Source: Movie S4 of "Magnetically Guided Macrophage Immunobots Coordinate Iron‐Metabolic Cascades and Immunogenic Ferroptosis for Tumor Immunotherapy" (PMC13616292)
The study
The authors let mouse bone marrow-derived macrophages engulf 5 µm silica Janus particles, half coated with hard-magnetic FePt and carrying lipopolysaccharide. The loaded cells, called immunobots, hold one, two, or three or more particles. The authors test how external magnetic fields move them and what they do to tumour cells.

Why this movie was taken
It is part of the tests of magnetic steering in different surroundings. An opening title card names three: glass, an endothelial cell layer (human HUVEC monolayer in the paper) and whole blood. The matching figure uses immunobots remagnetised by a pulse after uptake. The whole-blood part is labelled 10 Hz, 10 mT (rotating field), with a 50 µm scale bar. There, cells appear green on black; the dye is not stated for this movie (the paper uses CFSE in other assays). Tracking software adds the yellow lines (trajectories) and # numbers (cell identities). No clock is visible in the frames seen, and playback speed is not given.

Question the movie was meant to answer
How do immunobots move under a rotating magnetic field in each environment, and does their motion differ between environments?

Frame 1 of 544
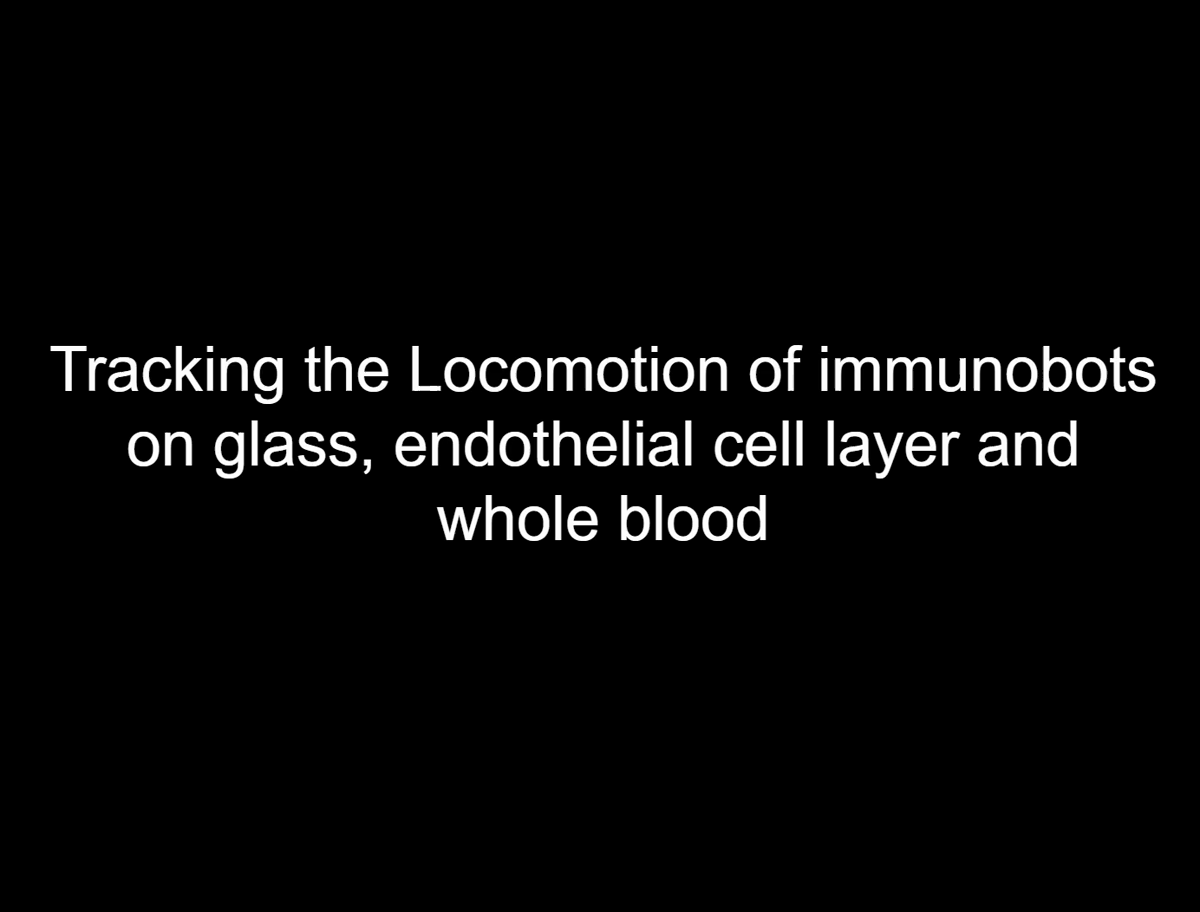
The system is a mouse bone marrow-derived macrophage turned into a passenger-carrying vehicle. Macrophages engulf particles by wrapping actin-driven membrane around them, and here each cell has taken up one or more 5 µm silica spheres, large cargo for a cell probably only 10 to 20 µm across. The FePt cap on each sphere holds a permanent magnetic moment, while its lipopolysaccharide can signal through TLR4 to push the macrophage toward an inflammatory, tumour-fighting state.

A rotating field pulls the caps round with it. If the internalised particles are held firmly by the phagosome and cytoskeleton, that torque should turn the whole cell. In cell-free microrollers, turning becomes travel mainly through the thin fluid layer between roller and wall, so some slip is normal (PMC8020797, PMC10290129). Such travel is far faster than macrophage crawling, which is typically around a micrometre per minute. Magnetic moment, which probably depends on particle number and alignment, must overcome drag and adhesion.

The three settings change that balance: smooth glass, to which macrophages readily stick through integrins; an uneven, living endothelial layer with its own adhesion molecules and glycocalyx; and blood, crowded with red cells. The movie has not yet shown any cell: this title card only names the settings, so the cells' starting state and motion remain unknown.

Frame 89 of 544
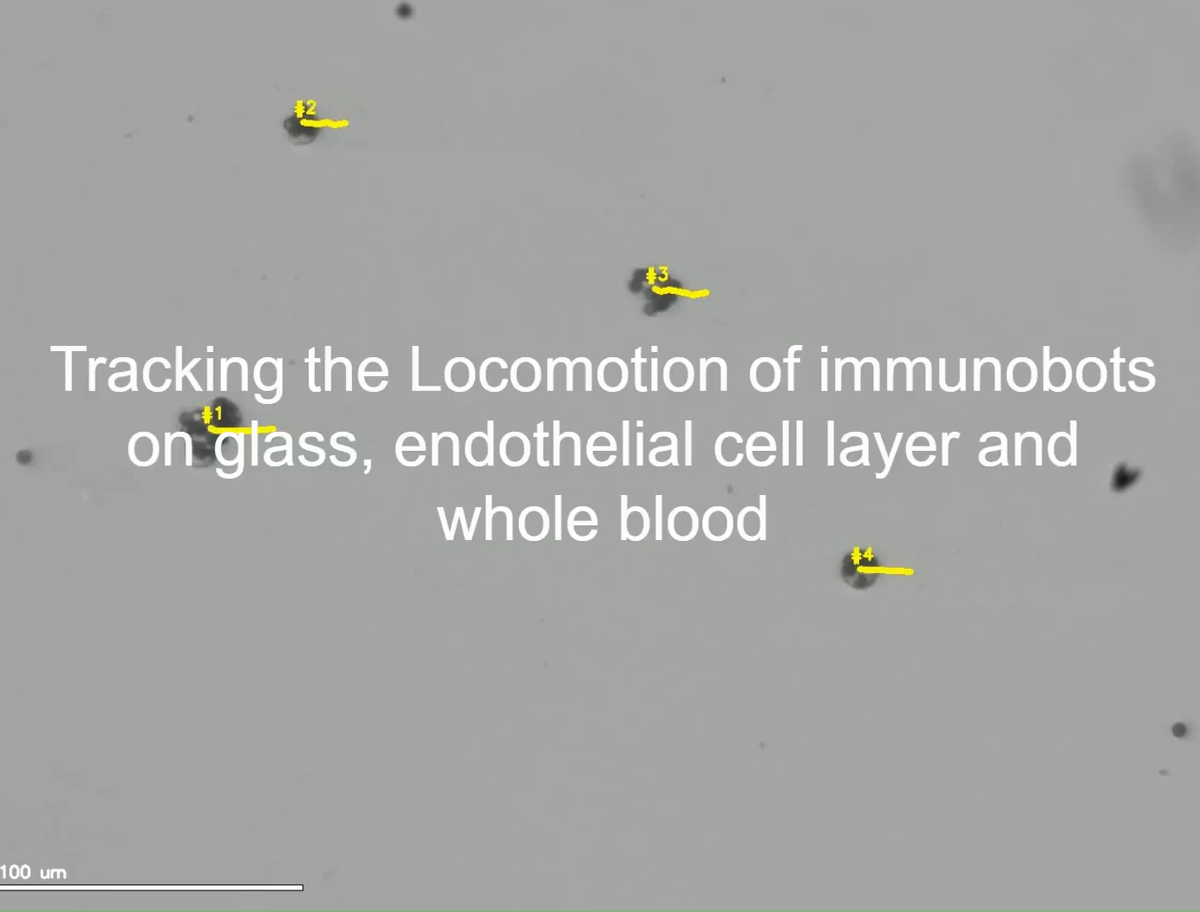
The macrophages are now being carried across an open surface, probably the glass, since no endothelial outlines or red cells surround them. All four tracked immunobots have moved the same way along nearly parallel paths, each about 15 to 20 µm, or one to two cell widths. Macrophages crawling on their own would be expected to head in different directions, so a shared outside drive is likely. Surface rolling under the rotating field fits, but the turning itself is not resolved, and fluid flow or stage drift could also give parallel tracks.

The cells stay compact, with no spread lamellipodia visible, which suggests weak adhesion that magnetic torque could overcome. Dark lumps, probably the light-blocking FePt caps, make #1 and #3 irregular; these may be heavily loaded cells or small clumps. The largest, #1, has the longest track and the small #2 the shortest, as expected if rolling distance per turn grows with radius, though four cells cannot establish this.

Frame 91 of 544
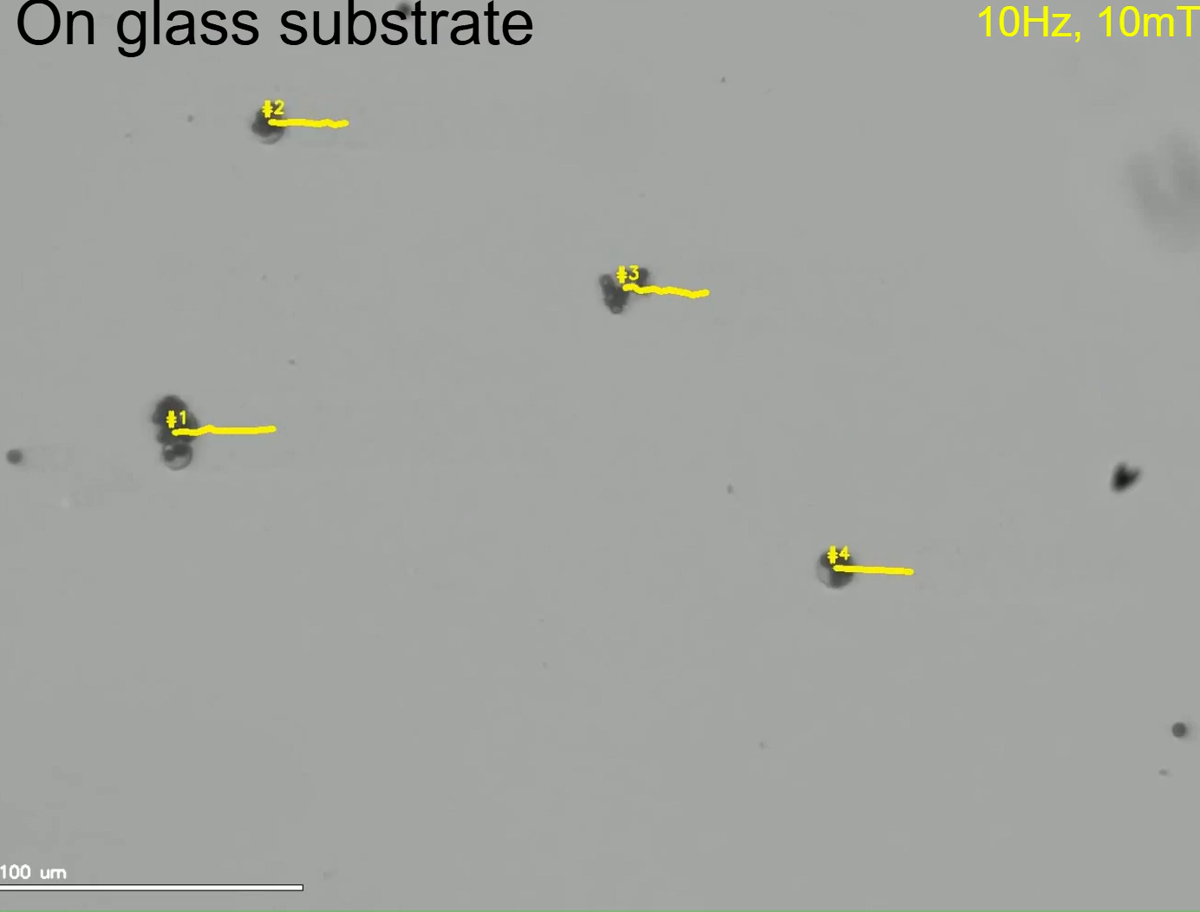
The immunobots keep advancing together on what the label now confirms is glass, at 10 Hz and 10 mT. Each gains roughly 8 to 12 µm along its earlier heading while several background specks stay put, which argues against stage drift. Magnetic rolling is strengthened but not proven: one small round body, possibly a loose particle, shifts about 3 µm the same way, which slower rolling or weak flow could explain.

The multi-lobed #1 changes from a broad cluster to a column lying across its path, and #3 also changes outline. Torque on particles at different sites probably tips these bodies, showing successive faces and perhaps settling #1 with its long axis along the rolling axis. Its lower lobe looks like a separate round cell, so #1 may be several cells joined.

#1 still leads, but #2 has caught up with #4, weakening the earlier link between size and distance. Magnetic moment, adhesion and slip probably matter too.

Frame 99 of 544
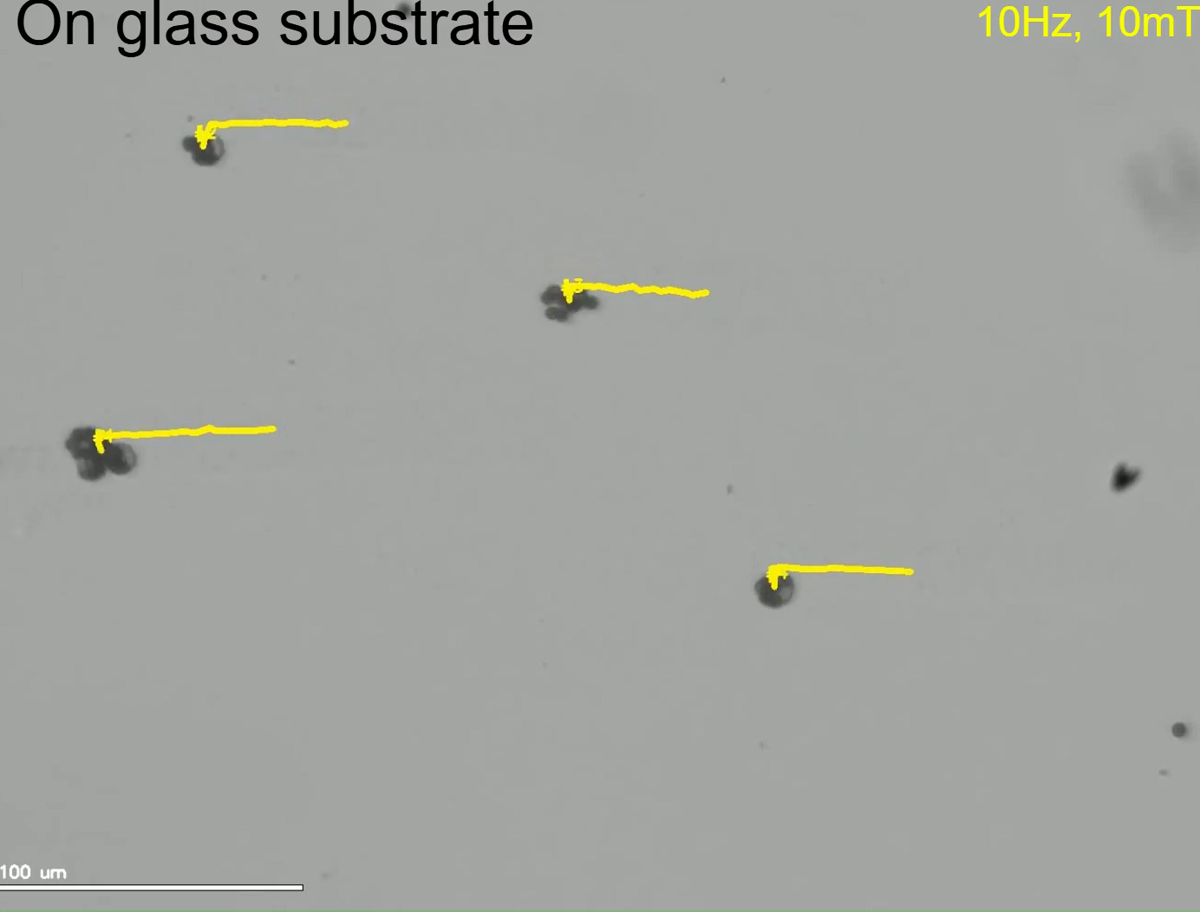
The immunobots have been steered: after running straight for another 18 to 24 µm, all four turn roughly 90° almost at once, and their first few micrometres on the new heading are parallel. Macrophages repolarising their own actin would turn at different times and angles, so the operator has probably redirected the field's rotation axis. The background specks stay put, which makes drift unlikely; redirected flow is possible but a poorer fit.

The cell bodies turn too. During the straight run, #2 keeps its darker, probably particle-rich side on one flank; after the turn, that side has swung round with the heading. Internalised particles thus seem mechanically coupled to the cell, probably through phagosome and cytoskeleton, so torque reorients the whole macrophage.

Cluster #1 alternates between column and broader shape while its dark lobe and its pale round cell stay at opposite ends across the path and a middle lobe swings between the leading and trailing sides. That fits rolling about its long axis rather than random tumbling. At the turn the whole cluster pivots, and its lobes stay joined, so its cohesion withstands this torque.

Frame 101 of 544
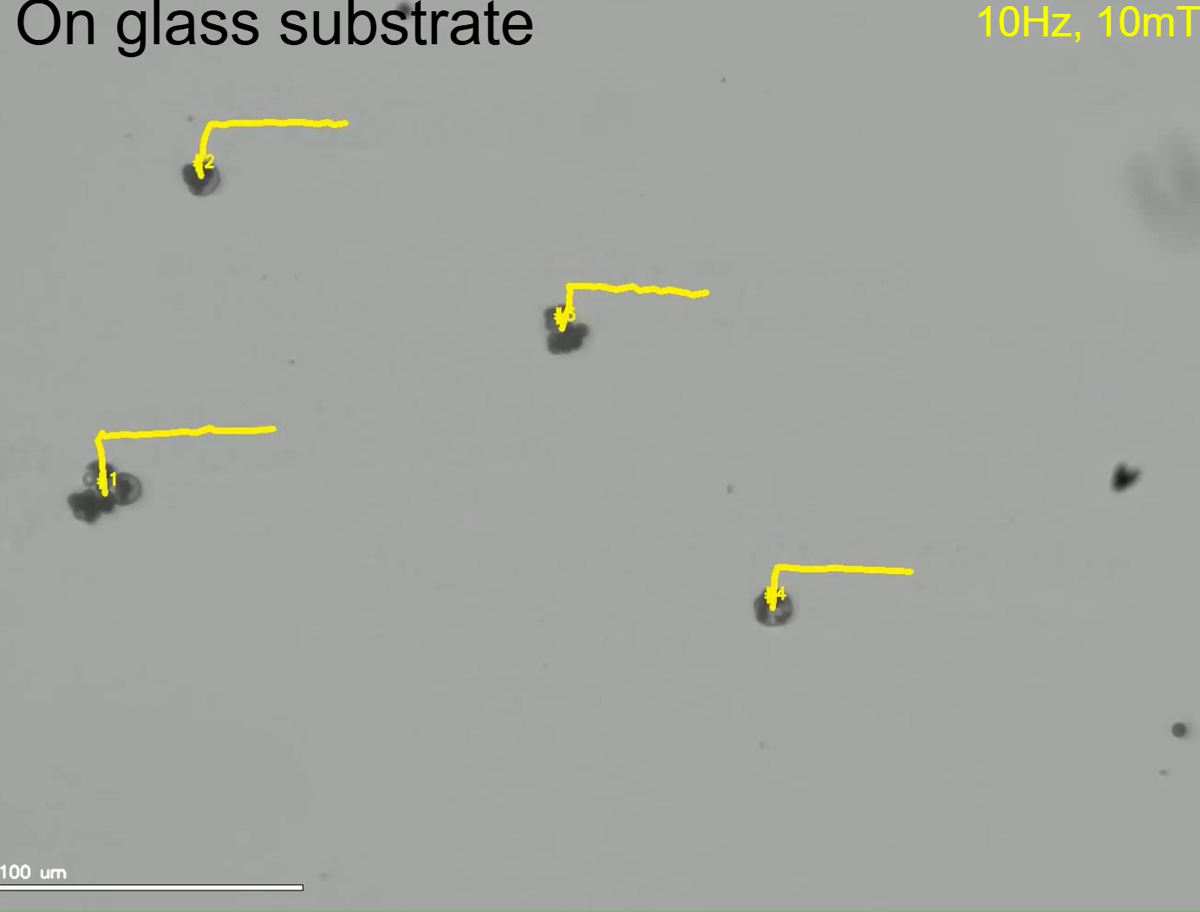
The immunobots hold the new heading, so the turn was a lasting change in drive. Macrophage #1 advances about 12 µm, #2 and #3 about 10 µm and #4 only about 6 µm, on nearly parallel paths. One shared command thus sets direction, while each body probably sets its own pace through magnetic moment, size, adhesion and slip. The background specks and a small round body off to the side stay still, which weakens the case for flow, although that body could be stuck.

Rolling gains support from inside the bodies: a pale patch in #4 moves to its leading edge, and #3 tumbles from a branched shape to two compact lobes. In #2 the dark, probably particle-rich part stays mostly on one flank, as expected if the cell rolls about an axis across its path.

Cluster #1 opens into a dark lobe and a paler round cell about 11 µm wide with dark contents, favouring several joined macrophages. A ring roughly 5 µm wide may be a silica particle.

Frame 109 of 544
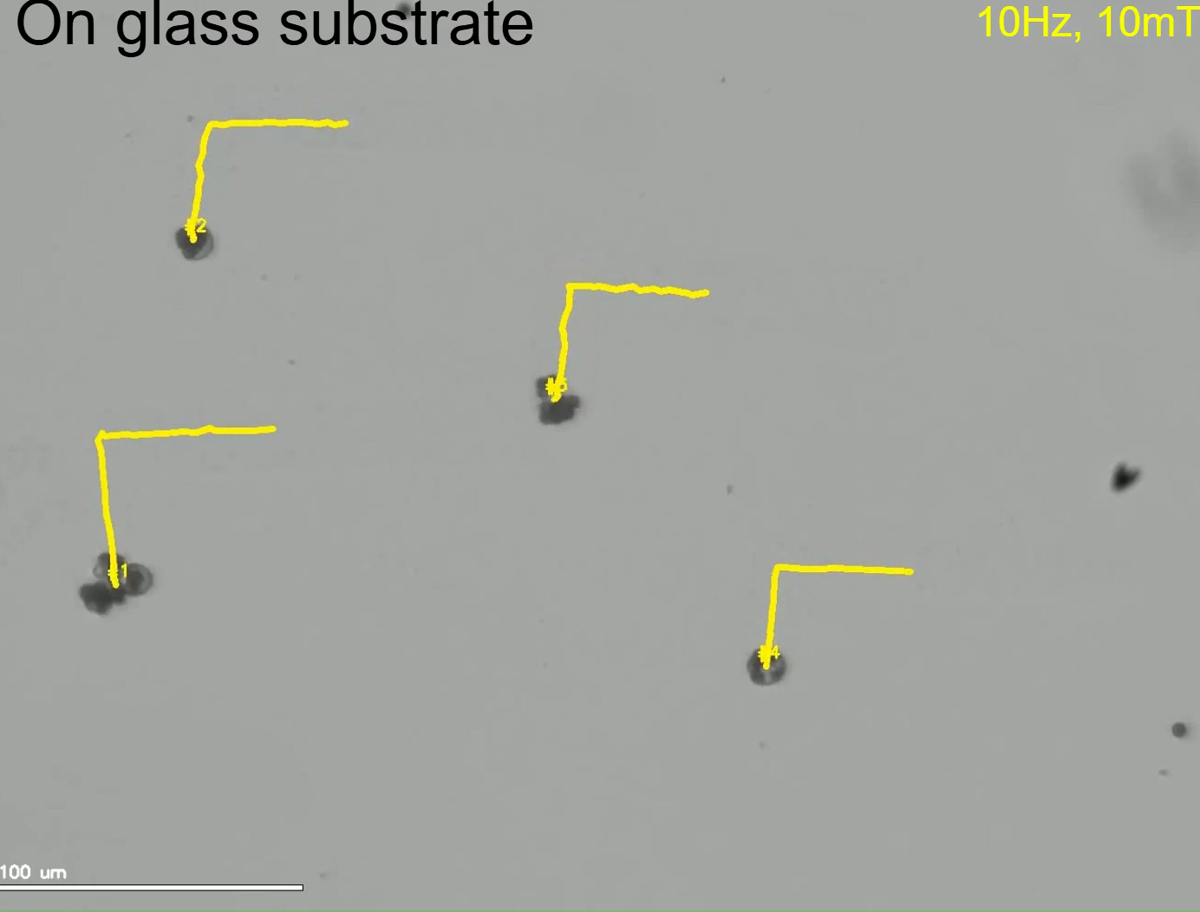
Cluster #1 is rolling as one nearly rigid body. Its dark lobe and pale round cell stay at opposite ends across the path, while a lobe bearing a ring-like particle swings from the trailing to the leading side, disappears when the group is edge-on, and ends trailing again. The column and broad shapes are therefore successive views of one body turning about its long axis. Cell-cell contacts evidently withstand the torque.

One such swing takes the lobe about 10 µm forward while the cluster barely advances, so it probably slips heavily on the glass. Turning that outpaces travel favours magnetic torque over passive rolling in flow.

#1 covers about 31 µm, #3 about 24, #2 about 21 and #4 about 19, again favouring larger bodies, though magnetic load may differ too. #1 veers slightly one way and the others the opposite way, perhaps because the cluster is lopsided. Compact shapes still give no sign of macrophage spreading.

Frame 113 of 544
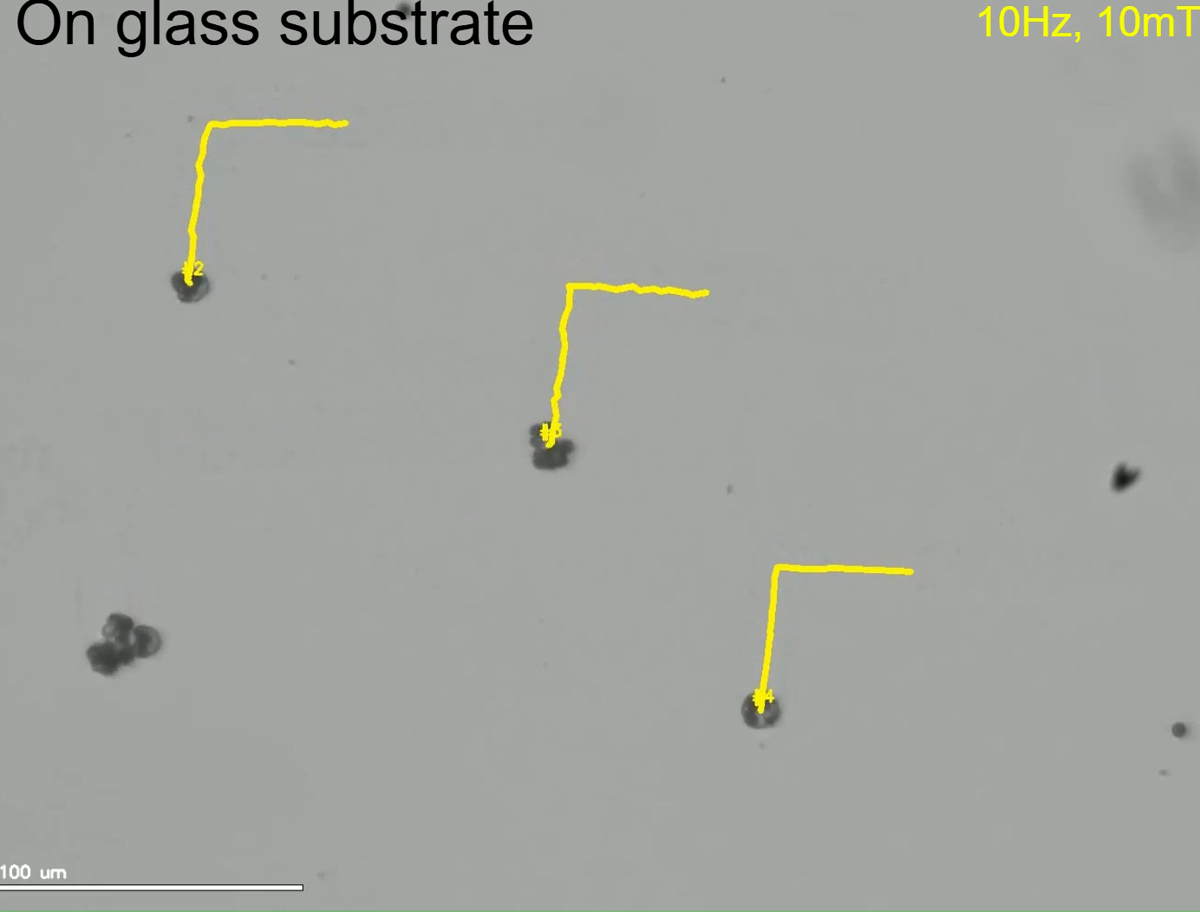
The immunobots keep rolling on the same heading, and their rotations now look synchronised. #2 briefly shows a dark bump on one flank, #3 opens from a compact body into several dark lobes around a pale gap, and #1 swings its ring-bearing lobe from the trailing to the leading side. All three then return almost together to nearly their starting views. Bodies rolling freely in flow would turn at rates set by their own size and shape, so this points to each being locked to the same rotating field. Frame sampling hides how many turns passed.

If they share a turning rate, differences in pace probably come from radius and slip: #1 covers about 20 µm, the others about 14 to 15 µm. All four take a long step first and a short one last. Similar long and short steps have been shared since the run began, so uneven frame timing is the likely cause, and the drive need not have weakened.

The lobes of #3 probably mark several FePt-capped particles, or joined cells. #1 stays whole; its missing trajectory is only a tracking gap.

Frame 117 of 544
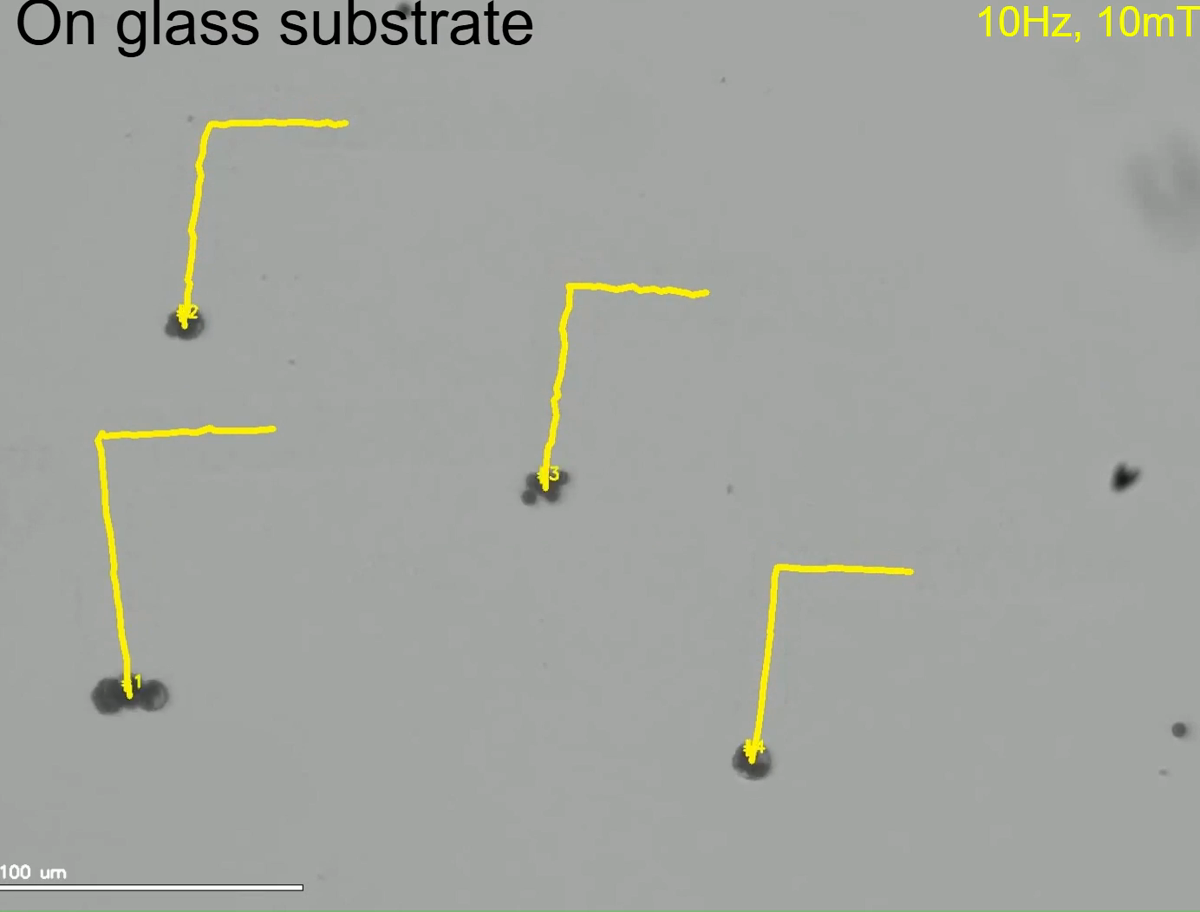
The immunobots keep rolling on the same heading, and #4 now shows how variable one cell's grip can be. The slowest of the four earlier, it covers about 17 µm here, matching the much larger #1, while #2 and #3 gain about 13 µm. Nearly half of #4's gain comes in a final surge of about 8 µm, while the others advance 2 to 4 µm, so a local cause is likely. A tiny speck fixed to the glass lies in its path and is covered by the cell just before the surge, so the macrophage may have caught on it and then released; slip giving way to traction is the alternative. This weakens the link between size and pace.

Before that surge, all four again share longer and shorter steps, as expected from uneven frame timing.

Rotation still looks coordinated: #1, #2 and #3 again regain compact or earlier views together, then the ring-bearing lobe of #1 and the dark bump of #2 both swing to the leading side. #3 turns out a round lobe about 5 µm wide, probably one silica particle bulging under tightly wrapped membrane or stuck outside; it stays with the body despite the torque.

